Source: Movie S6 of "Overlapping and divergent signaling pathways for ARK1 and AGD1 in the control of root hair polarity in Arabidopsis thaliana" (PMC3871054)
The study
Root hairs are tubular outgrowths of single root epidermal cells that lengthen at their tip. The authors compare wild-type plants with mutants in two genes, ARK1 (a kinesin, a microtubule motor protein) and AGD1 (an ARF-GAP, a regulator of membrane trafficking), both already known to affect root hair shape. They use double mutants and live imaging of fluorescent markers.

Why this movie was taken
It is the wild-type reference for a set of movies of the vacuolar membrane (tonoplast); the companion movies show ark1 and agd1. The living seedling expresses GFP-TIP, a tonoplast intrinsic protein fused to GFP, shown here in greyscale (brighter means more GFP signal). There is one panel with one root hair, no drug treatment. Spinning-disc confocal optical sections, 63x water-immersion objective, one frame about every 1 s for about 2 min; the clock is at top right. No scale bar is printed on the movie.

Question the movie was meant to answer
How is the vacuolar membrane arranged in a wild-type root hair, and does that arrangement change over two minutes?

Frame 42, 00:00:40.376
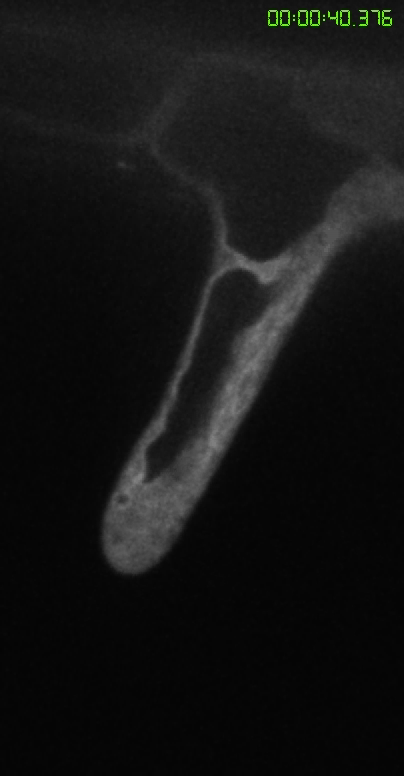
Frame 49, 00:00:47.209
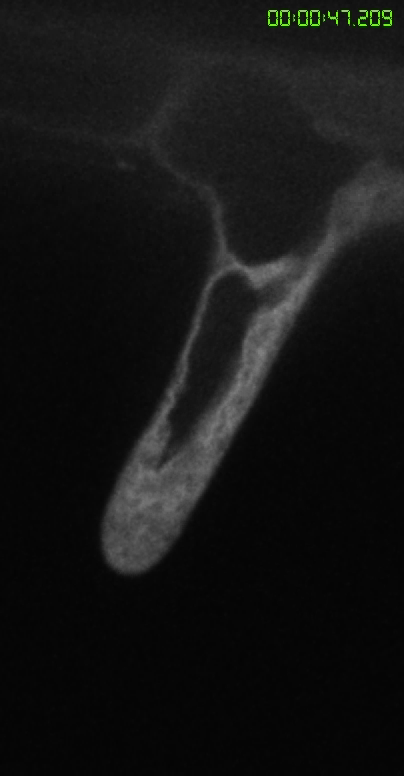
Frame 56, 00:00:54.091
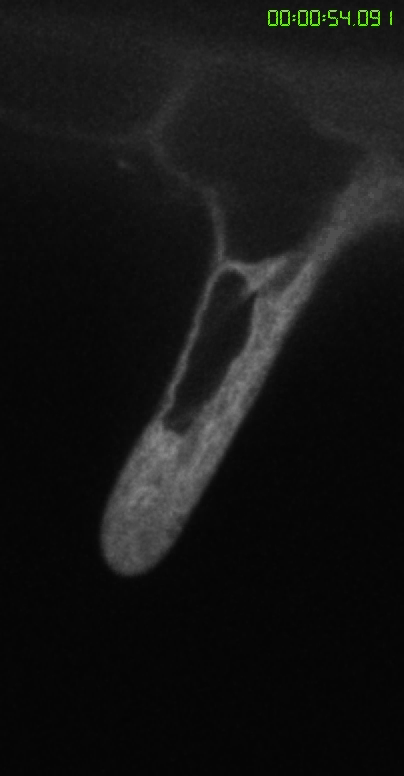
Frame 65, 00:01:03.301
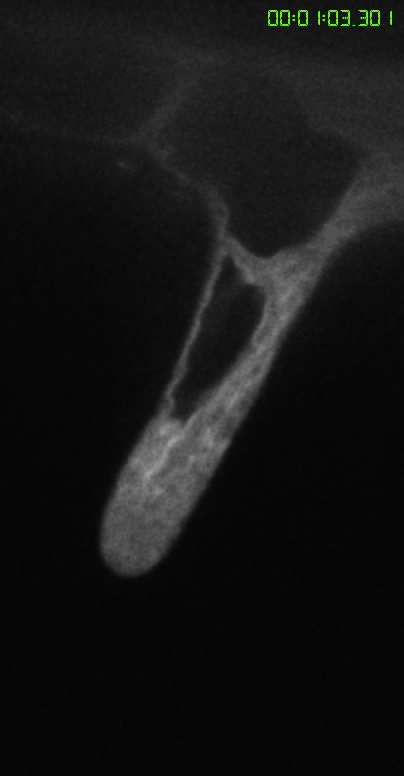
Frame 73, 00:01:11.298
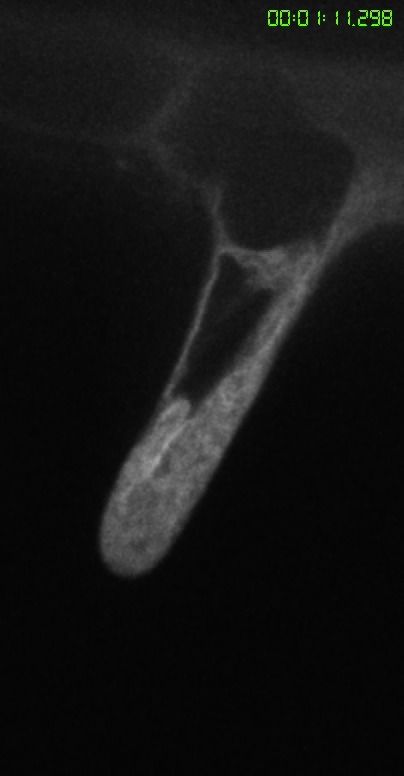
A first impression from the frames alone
The vacuole front falls back from the tip by more than a hair width while the tip does not retreat. Seen: the front is closest to the tip, about 1.2 hair widths behind it, near 36 s. It narrows to a slit, closes at 48-51 s, and lies about 2.6 hair widths behind near 90 s. By 108 s it reaches tipward again, to about 1.8. The tip creeps forward throughout. Known: in a growing hair the large vacuole normally advances behind the dome. Inference: tipward delivery by the outer lane temporarily exceeds baseward return by the inner lane, so cytoplasm accumulates under the dome and displaces the lumen. The steady vacuole-to-tip distance often assumed would then be an average over large excursions lasting about a minute. A change in focus could exaggerate the effect.

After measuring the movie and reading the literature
Vacuole front withdraws while root hair keeps growing
In one optical section of one growing wild-type Arabidopsis root hair, the front of the large vacuole drops back from about one to about two and a quarter hair widths behind the tip within 40 seconds, while the tip itself does not retreat.

A growing root hair keeps its dome filled with cytoplasm while the large vacuole follows behind. The source paper says this for wild type: the tonoplast is 'highly dynamic', confined to a subapical region and 'maintained at a distance' from the apex. This movie shows how loose that distance is, in one event in one section of one hair.

Two limits come first. Whether the vacuole retreated in three dimensions cannot be tested here, and the proposed cause failed the one test that could be run.

The front lies about 0.95 hair widths behind the tip at frame 36, 1.73 at frame 51 and 2.26 at frame 76, then returns to about 1.7 near frames 106-111. A second measure agrees. The retreat of more than one width is confirmed; the reported 2.6 is too large. About 0.5 widths come in five frames as an apical slit closes. Outer hair width is constant and a landmark moves under one pixel along the hair, so gross drift is unlikely.

The tip does not retreat. It may slow: a brightness-based edge slows several-fold during the retreat, but a steepest-gradient edge does not. I therefore do not claim that retreat and growth are independent.

Bright, tonoplast-rich cytoplasm fills the space. The lumen edge sweeps from the inner flank to the left wall, first near the tip, later further back. Section lumen area falls by about 40% and hair signal rises to 15-20% above frame 1. The front thus closes from the side rather than withdrawing like a piston.

The suggested cause was tipward delivery outrunning baseward return. Opposed lanes are real, and inner return slows in one lane choice, though another places the low point after the retreat. In frames 38-58 cytoplasmic area grows about 125 square pixels per frame, while measured net flux is +29 to -55 depending on station. Either cytoplasm enters from out of plane or texture speed is not bulk flow. Rotation of the lumen out of the section remains the main rival (about 30%).

Neither mutant movie repeats the retreat. In ark1 (S7) lumen area falls 37% by flank thickening while the front moves less than 0.1 widths; agd1 (S8) was judged by eye.

The nearest paper, on rice, already states that tip cytoplasm thickness in growing hairs changes continuously with streaming; an Arabidopsis study shows actin-dependent tonoplast movement. What remains new is the size, timing and sideways form of one excursion. Practically, a single still cannot give a hair's vacuole-to-tip distance. Fast z-stacks in several wild-type hairs would decide the rest.

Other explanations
1. The lumen rotates or shifts above or below the section with little change in true front distance: about 30%. For: flux budget does not close, sideways closure and grey, sloping-looking membrane. Against: outer geometry stable, and cytoplasm-occupied area stays high to the end. Not excludable without z-stacks.
2. Stage or focus drift: about 5%. Width constant to 2-3%, landmark drift under 1 px along the hair. Width is insensitive to a small z shift near the midplane; tip-edge slope does vary 0.06-0.11.
3. Lane-flux imbalance as sole cause: about 15%, a subset of the best explanation; budget fails.
4. Slower tip growth and vacuole retreat share a cause: possible, not given a separate probability; slowing appears with brightness-based edges and disappears with the steepest-gradient edge.
5. Loss of lumen volume by fragmentation or water efflux: under 5%; not measured in 3D.
6. Segmentation artefact for the front: effectively excluded; four thresholds plus a second measure agree.

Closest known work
Nearest: PMC10654324 (opened; rice PRX102). It states that dense cytoplasm thickness at the growing hair tip 'is continuously changed along to the cytoplasmic streaming', and therefore took ten photos at 3 s intervals and used the thinnest. Same: apical cytoplasm thickness fluctuates within seconds in growing wild-type hairs. Differs: rice, light microscopy, no tonoplast marker, no time course, excursion size or slit closure in passages read. What is left as new: the size and time course of one excursion and the sideways closure, in Arabidopsis with a tonoplast marker.
PMC4195547 (opened; VTI13): actin-dependent movement of the vacuolar membrane in Arabidopsis hairs, lost in latrunculin B; no front distance in passages read.
PMC3792037 (opened; myosin XIK): large vacuoles approach the tip within 1.5 min of latrunculin; drug-induced, opposite direction.
PMC3953408 (opened): circulation and reverse-fountain streaming, turnaround behind the apex; accounts for opposed lanes only.
PMC10009167 (opened): vacuole occupies most of the wild-type hair; no such dynamics in passages read.

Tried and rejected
First automatic lumen segmentation picked wrong components; replaced by a sloped boundary mask. Raw cross-correlation was dominated by static structure; replaced by time-detrended correlation with an imposed-shift control. Lane flux alone as the explanation: tested, failed. 'Retreat uncoupled from growth', claimed in an earlier draft: withdrawn after checks. The width-from-threshold value for S7 in a check (86 px) was wrong because it skipped the lumen; outer width is 151 px. An earlier draft's remark that the dense region spans nearly the full width for over 20 s was not measured and is dropped. No absolute speeds: the movie has no scale bar. Nine literature searches found no measured front excursion in root hairs; this covers titles and abstracts of open papers only.

